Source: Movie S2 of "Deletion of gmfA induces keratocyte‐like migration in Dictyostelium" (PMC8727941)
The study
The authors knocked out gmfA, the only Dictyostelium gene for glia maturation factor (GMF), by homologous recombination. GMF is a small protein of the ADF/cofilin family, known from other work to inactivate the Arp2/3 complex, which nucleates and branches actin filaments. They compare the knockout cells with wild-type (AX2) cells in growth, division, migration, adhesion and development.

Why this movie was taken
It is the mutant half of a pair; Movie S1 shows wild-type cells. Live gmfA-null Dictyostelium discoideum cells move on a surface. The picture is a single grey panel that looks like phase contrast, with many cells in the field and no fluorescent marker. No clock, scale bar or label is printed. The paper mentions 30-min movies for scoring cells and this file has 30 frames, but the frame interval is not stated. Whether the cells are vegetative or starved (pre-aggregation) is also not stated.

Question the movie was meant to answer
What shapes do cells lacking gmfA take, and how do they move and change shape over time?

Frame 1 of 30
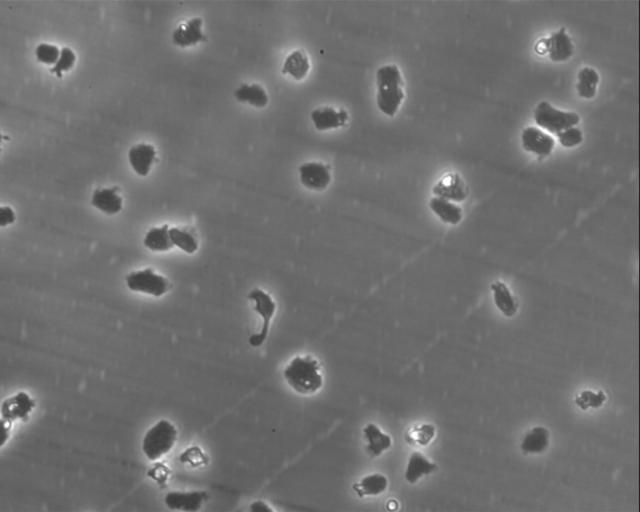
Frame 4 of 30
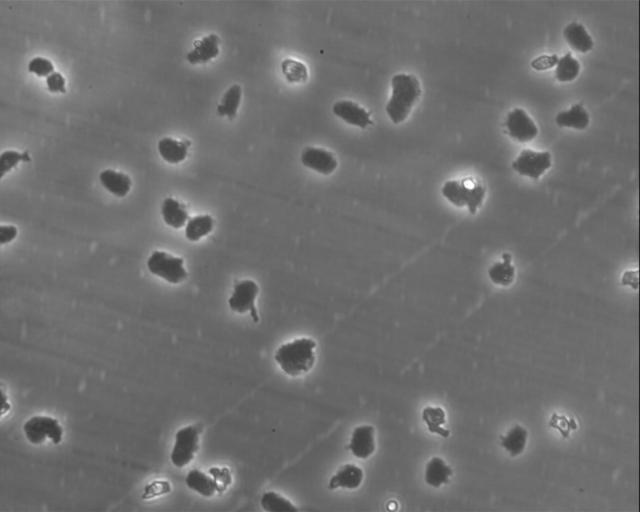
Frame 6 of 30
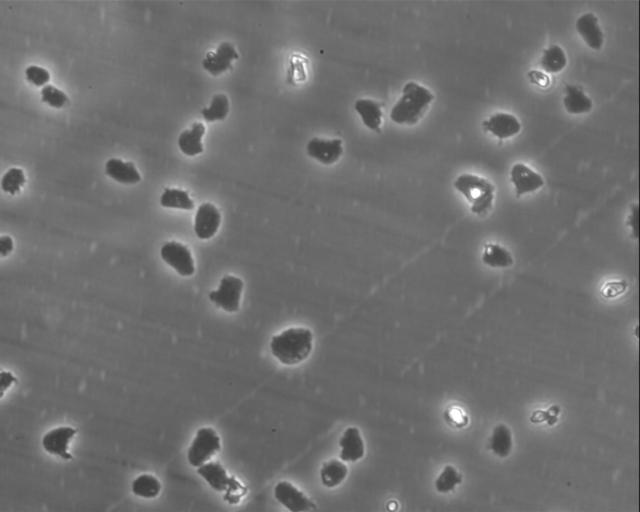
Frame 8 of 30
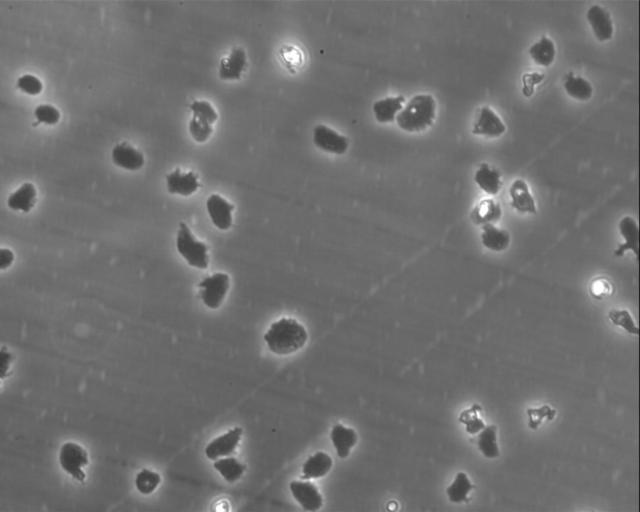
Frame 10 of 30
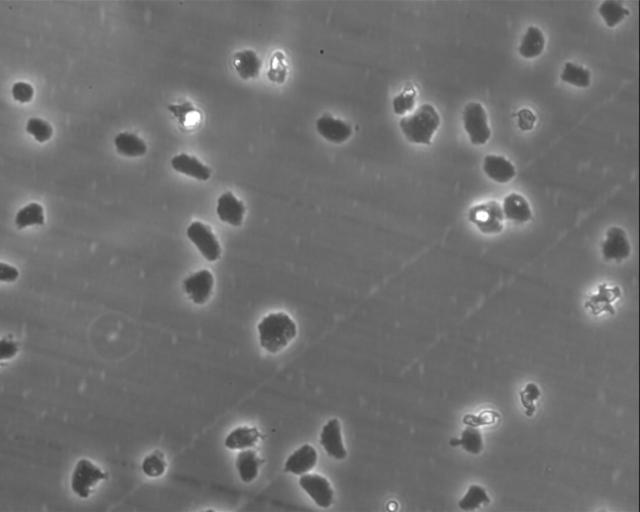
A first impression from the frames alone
Broadside gliders steer along smooth arcs, and the body axis turns with the heading. Seen: the paths called nearly straight bend steadily over the whole movie. The upper-central cell goes from rightward-down through down to leftward-down, and its long axis turns from upright to lying flat to oblique, staying roughly across the path. The central cell bends the other way, from up to left to slightly down, and its oval also turns. The formerly necked cell and the lower-left cell bend gradually too. Inference: steering seems to come from a slow asymmetry along one wide front, not from choosing a new pseudopod. Edge spikes change within a frame or two, far faster than the heading. A stable left-right difference in actin assembly or rear contraction could set the curvature.

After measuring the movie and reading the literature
Sideways-gliding amoebae drift into gentle bends
Amoebae lacking the gmfA gene glide broadside along gently bending paths and their long axis turns with the path; the bends look more like slow random drift than steady steering, and the body may swing round slightly after the direction changes.

Not tested: nothing here shows actin or myosin, so what starts a turn is unknown; and the lag described below was not counted cell by cell.

Most Dictyostelium cells travel lengthwise and turn sharply by choosing new pseudopods. Cells without gmfA travel sideways behind one broad front. The first reader saw that these gliders follow bending paths with the body turning too, and proposed that a stable left-right difference sets the bend.

The observation holds. The upper-central cell turns about 137 degrees, from rightward-down to leftward-down, while its axis goes from upright to flat to oblique; the central cell bends 90 degrees the other way. The necked and lower-left cells bend mainly late. Of 30 mutant track pieces, 23 lie more than 60 degrees across their heading (21 of 28 when the upper-central cell is counted once), and three do not glide broadside. With identical masks the figures are 17 of 22 in the mutant and 0 of 21 in the wild type. The axis follows the heading better than chance. Fine edge detail is lost within a frame while elongation persists.

The steering idea is less well supported. Steady curvature should make heading variance grow with the square of time; over 19 tracks it grows about linearly, and memoryless turning fits better than long-lived curvature. The largest turn is not exceptional. But a memory of up to about six frames is not excluded, wild type also looks linear, and isolated cells flatten at long lags on few data. Contacts may add to turning, since only 31% of windows are isolated.

One tentative extra: axis rotation correlates better with earlier than with later heading rotation, and isolated cells peak at two frames, where simulated rigid or leading bodies would not. Against it, the pooled correlation keeps rising to six frames, isolated cells show an unexplained negative value at minus three, and fragments of one large cell were left in. The order is suggestive; the delay is not established.

The paper already reports sideways migration and persistence, and its plotted pre-aggregation tracks bend, but it does not analyse turning. In fish keratocytes velocity also turns before the traction dipoles, and turning by asymmetric myosin exists in theory. This is a new case of a known behaviour. Longer, sparse tracks with a known frame interval would settle both points.

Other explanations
1. Stable left-right asymmetry sets curvature (first reader). For: the upper-central cell turns one way; a memory of up to about 6 frames is not excluded. Against: long-memory models (12, 30 frames) predict lag-6 autocorrelation 0.34-0.73 and 0.46-0.83, data 0.18; the necked and lower-left cells bend late. As a general rule about 15%.
2. Contacts do much of the turning. For: only 31% of 5-frame windows are isolated; the upper-central cell touches another about frames 7-13 and joins a clump at 27-30; 3-frame turns p90 21.6 deg in contact against 16.7 isolated; isolated heading variance is lower and flattens. Against: medians are close (9.6 against 8.5 deg). Main cause about 20%; contributor likely.
3. Mask, halo or drift artefact. Against: two mask types give the same broadside angle and wild type differs. For the broadside angle about 3%; for the lag, which depends on ellipse fits in touching cells, about 20%.
4. Axis turns first and steers. Against: near-zero or negative correlation at axis-early lags, while a simulated leading axis is detected. About 8%.
5. A common external cue. Against: bends go both ways, 12 and 7 of 19 tracks (11 and 8 with 2-frame headings). About 4%.

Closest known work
Nearest: PMC6396918 (opened, passages): in fish keratocytes avoiding each other, velocity direction changes before the principal traction dipoles. Same order, heading first; differs in organism, in measuring traction dipoles not the body axis, and in the collision-avoidance setting.
PMC8727941 (source, opened): broadside migration, persistence and plotted bending tracks; no turning analysis.
PMC9563996 (opened, passages): fan-shaped Dictyostelium elongated across its motion, driven by a basal actin wave, with short-lived small protrusions at the leading edge.
PMC6799977 (opened, passages): model; uses trajectory curvature to separate modes and simulates a turning instability.
PMC5705165 (opened, passages): keratocyte model, straight or circular paths, turning by asymmetric myosin; the first reader's mechanism exists in theory.
PMC8666840 (opened, passages): fan-shaped Dictyostelium traction; trajectory treated as linear.
PMC2581918 (abstract only): shape-motion correlation in ordinary Dictyostelium. PMC5839343 (Camley 2017, crawling and turning) could not be opened.
Left as new: a heading-variance measurement and a tentative axis lag in gmfA-null cells.

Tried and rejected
Difference-from-median masks missed cells; replaced. Single-frame headings are noise-limited (negative lag-1 correlation). The upper-central cell was re-tracked from a seed; a check removed its duplicate, checks did not, and this is now corrected in the count but not in the correlations. The claim in my first draft that the lag survives removing both large cells is withdrawn, because fragments stayed in. Persistent-curvature models fitted worse. Left/right bias 12 against 7 was not convincing. Fig. 2A suggests roughly 0.4 um/px, but frames were not turned into minutes. Missing and not run: per-track lag count, lag after removing fragments, wild-type lag, isolated-cell bootstrap.

